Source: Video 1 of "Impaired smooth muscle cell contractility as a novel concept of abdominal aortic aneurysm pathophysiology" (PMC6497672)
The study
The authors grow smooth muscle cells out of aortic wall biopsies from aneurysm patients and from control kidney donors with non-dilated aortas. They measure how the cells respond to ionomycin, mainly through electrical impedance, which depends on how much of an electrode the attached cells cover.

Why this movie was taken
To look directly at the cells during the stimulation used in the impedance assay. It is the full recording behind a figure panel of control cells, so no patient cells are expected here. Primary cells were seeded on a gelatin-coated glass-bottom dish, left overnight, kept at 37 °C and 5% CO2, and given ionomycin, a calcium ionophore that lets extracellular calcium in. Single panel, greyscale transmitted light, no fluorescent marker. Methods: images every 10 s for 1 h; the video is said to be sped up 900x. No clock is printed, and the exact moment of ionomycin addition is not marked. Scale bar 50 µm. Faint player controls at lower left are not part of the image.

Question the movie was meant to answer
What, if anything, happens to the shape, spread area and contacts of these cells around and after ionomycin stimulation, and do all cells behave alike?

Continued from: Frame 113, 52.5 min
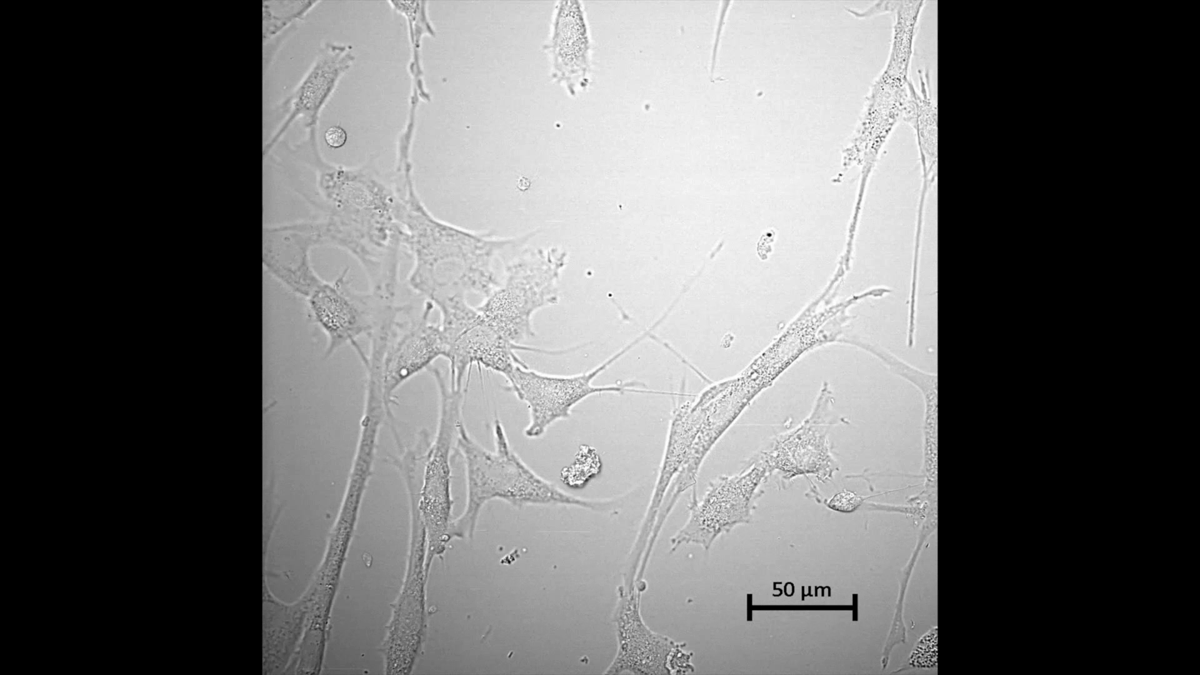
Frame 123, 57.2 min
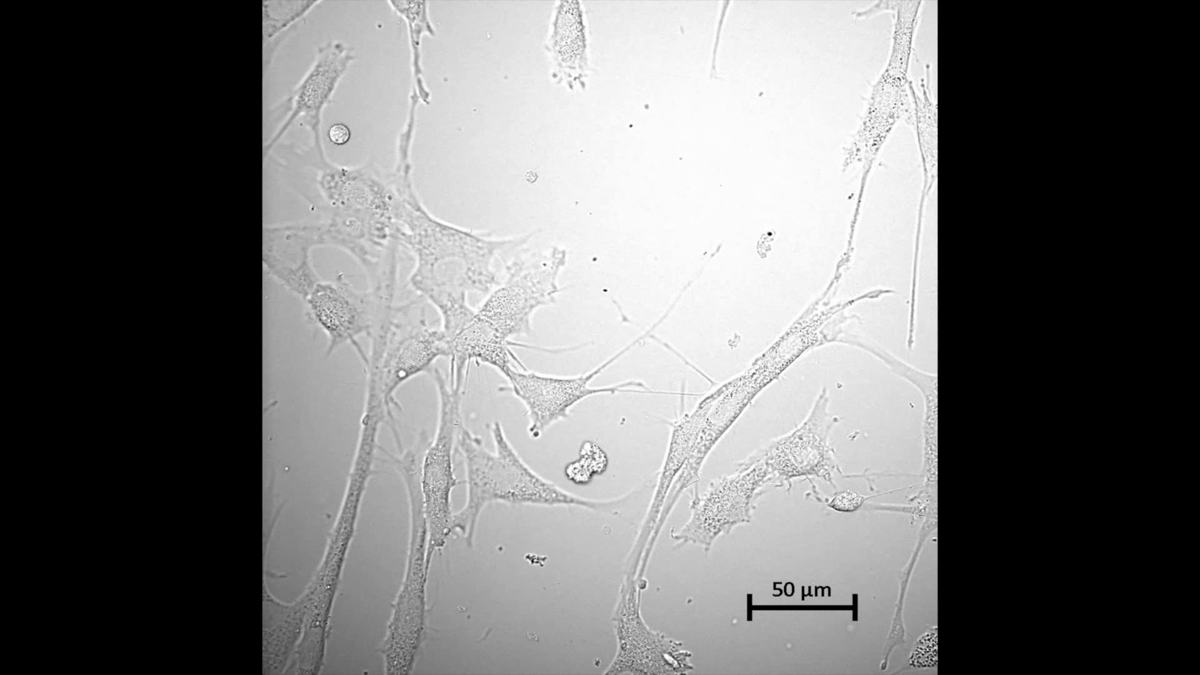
The two cells that lost their shared anchor now settle into a new balance rather than collapsing. The central cell's dark, thickened stub thins and flattens by 57.2 min and the fine strands toward the cluster are no longer clear. The withdrawn cytoplasm has probably spread back into the body while the retraction fibres detached or were reeled in. Its long tapered process holds.

The cell at the lower margin exchanges most of its rounded lumps for finger-like projections, established by about 55 min. This suggests that actin-based protrusion has largely replaced blebbing there, which weakens the case for a dying cell. The small angular cell's lower process narrows to a small terminal knob, and the crowded cluster's free edge becomes more pointed. The large round cell becomes distinctly two-lobed, through blebbing or late division; transmitted light cannot decide.

The long spindles keep their length near the end of the hour, and the central cell still points toward the large spindle through a faint strand. Whenever ionomycin entered, the visible response is local and varied, with no shared shortening; renewed glare makes the thin upper fringes unreadable.

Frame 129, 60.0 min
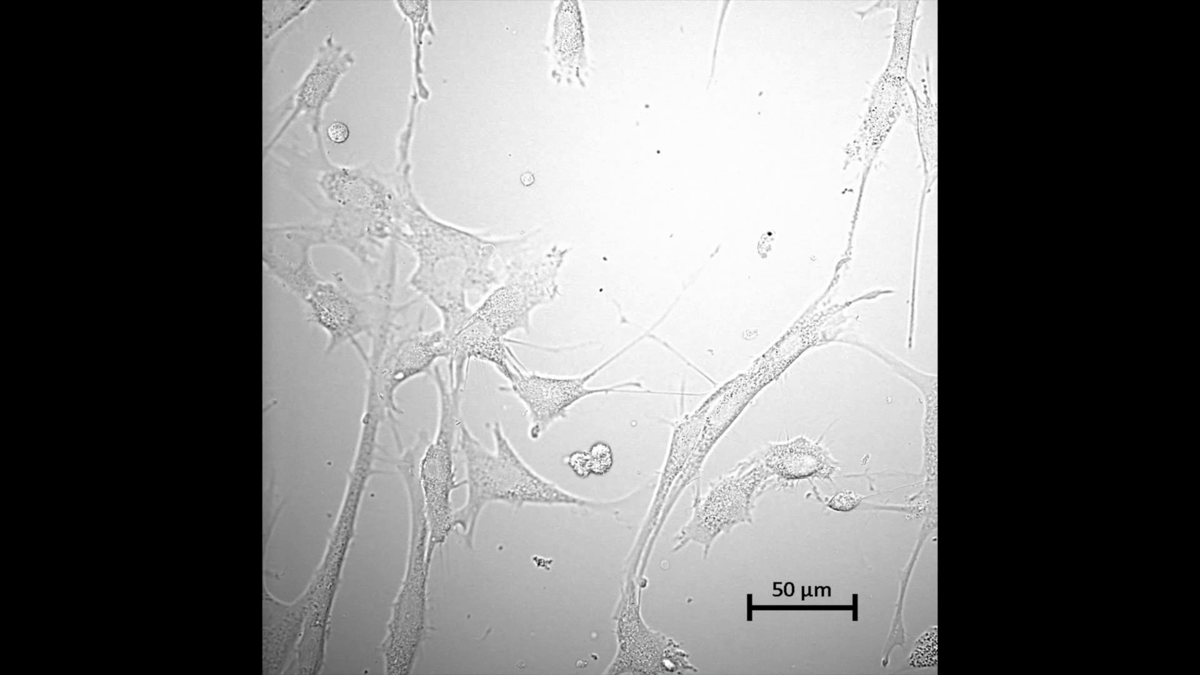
The flat cell that had already lost its tail and its contact with the large spindle gives up another large anchored region, while the culture as a whole stays spread to the end. Its tall pointed corner collapses toward the nucleus by about 25 µm: slowly at first, then about 14 µm between the images at 58.1 and 59.1 min, then more slowly again. The cell body becomes compact and oval, ringed by fine spikes that are probably retraction fibres left on surviving adhesions. The course fits an anchor that slips, fails and lets stored actomyosin tension recoil. Calcium could raise that force or weaken adhesions, but spontaneous retraction would look alike. The spiky-edged neighbour touching its other side stays spread, so adjoining cells respond differently.

The large round cell's lobes separate more clearly, and a small bulge appears on one by 60.0 min. That slightly favours blebbing over division, without settling it.

The long spindles keep most of their length for the hour, and the central cell's bridge survives only as a faint strand. This recording therefore shows local, cell-specific retraction but no shared shortening. Without a marked addition time, neither the retractions nor the stability of the anchored cells can be assigned to ionomycin.

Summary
Smooth muscle cells convert cytosolic calcium into myosin force, while adhesions decide whether that force shortens the cell or remains as tension. For the first 8 min these cells held their anchors, and some compact ones spread. Local releases followed: the central cell withdrew its lower process (9-14 min), a flat cell its tail (14-18 min), another cell snapped in a slender tail and became compact (17.8-20.6 min), and a lower spindle freed one end (38-40 min). The margin cell blebbed from 25 min and bore mostly finger-like projections by 55 min. At 43-50 min several losses clustered: the large right-hand spindle slimmed, the flat cell lost its hold on it, an upper-left strand turned knobby and a neighbour contact parted. The flat cell then collapsed at 57-60 min. Most long cells kept their length. Anchor failure and actomyosin recoil, balanced by renewed protrusion, probably explain this.

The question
The movie answers it partly. Cells do not behave alike: some retract, bleb or lose contacts, others stay spread, and some extend processes. There is no synchronous shortening. Spread area falls in the compact cell below the oval gap, the flat cell and the slimming spindle, but the oval gap itself loses about half its area as its neighbours spread in; total coverage was not measured. Whether ionomycin caused any of this is unanswered. The repeated brightenings are mostly recoveries from darker images and do not date an addition. The best hint is near 25 min, when a floating body drifts in and settles as blebbing starts, and even that is weak. A player readout of 03:09 in the first frame suggests the clip may start after the recording did. Images about a minute apart, no untreated dish and invisible isometric tension limit the reading; smooth muscle contraction read by impedance can take about 30 min to peak (endothelin-1, PMC5897024).

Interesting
First, the small angular cell grows a thin process from about 30 µm at 17.8 min to about 65 µm at 43.1 min, and it persists at 60.0 min. Protrusion therefore continues while neighbours retract. I am fairly sure of the growth, less of its exact length, because glare hides the tip. Actin and microtubule imaging with inhibitors would identify its driver.

Second, blebs at the lower margin cycle for some 20 min and are then largely replaced by finger-like projections, while the small angular cell's blebs (34-39 min) vanish. This suggests reversible cortical failure and repair rather than death. I am confident of the reversal, moderately of the mechanism. Calcium, myosin and membrane-integrity reporters, with blebbistatin, could test it.

Third, the large round cell goes from smooth (32.8 min) to lumpy (43.1 min) to lobed (60.0 min). It may be blebbing, dying or finishing division; I slightly favour blebbing. DNA, annexin V and tubulin labels would decide. A marked addition with vehicle control would show whether ionomycin is involved.

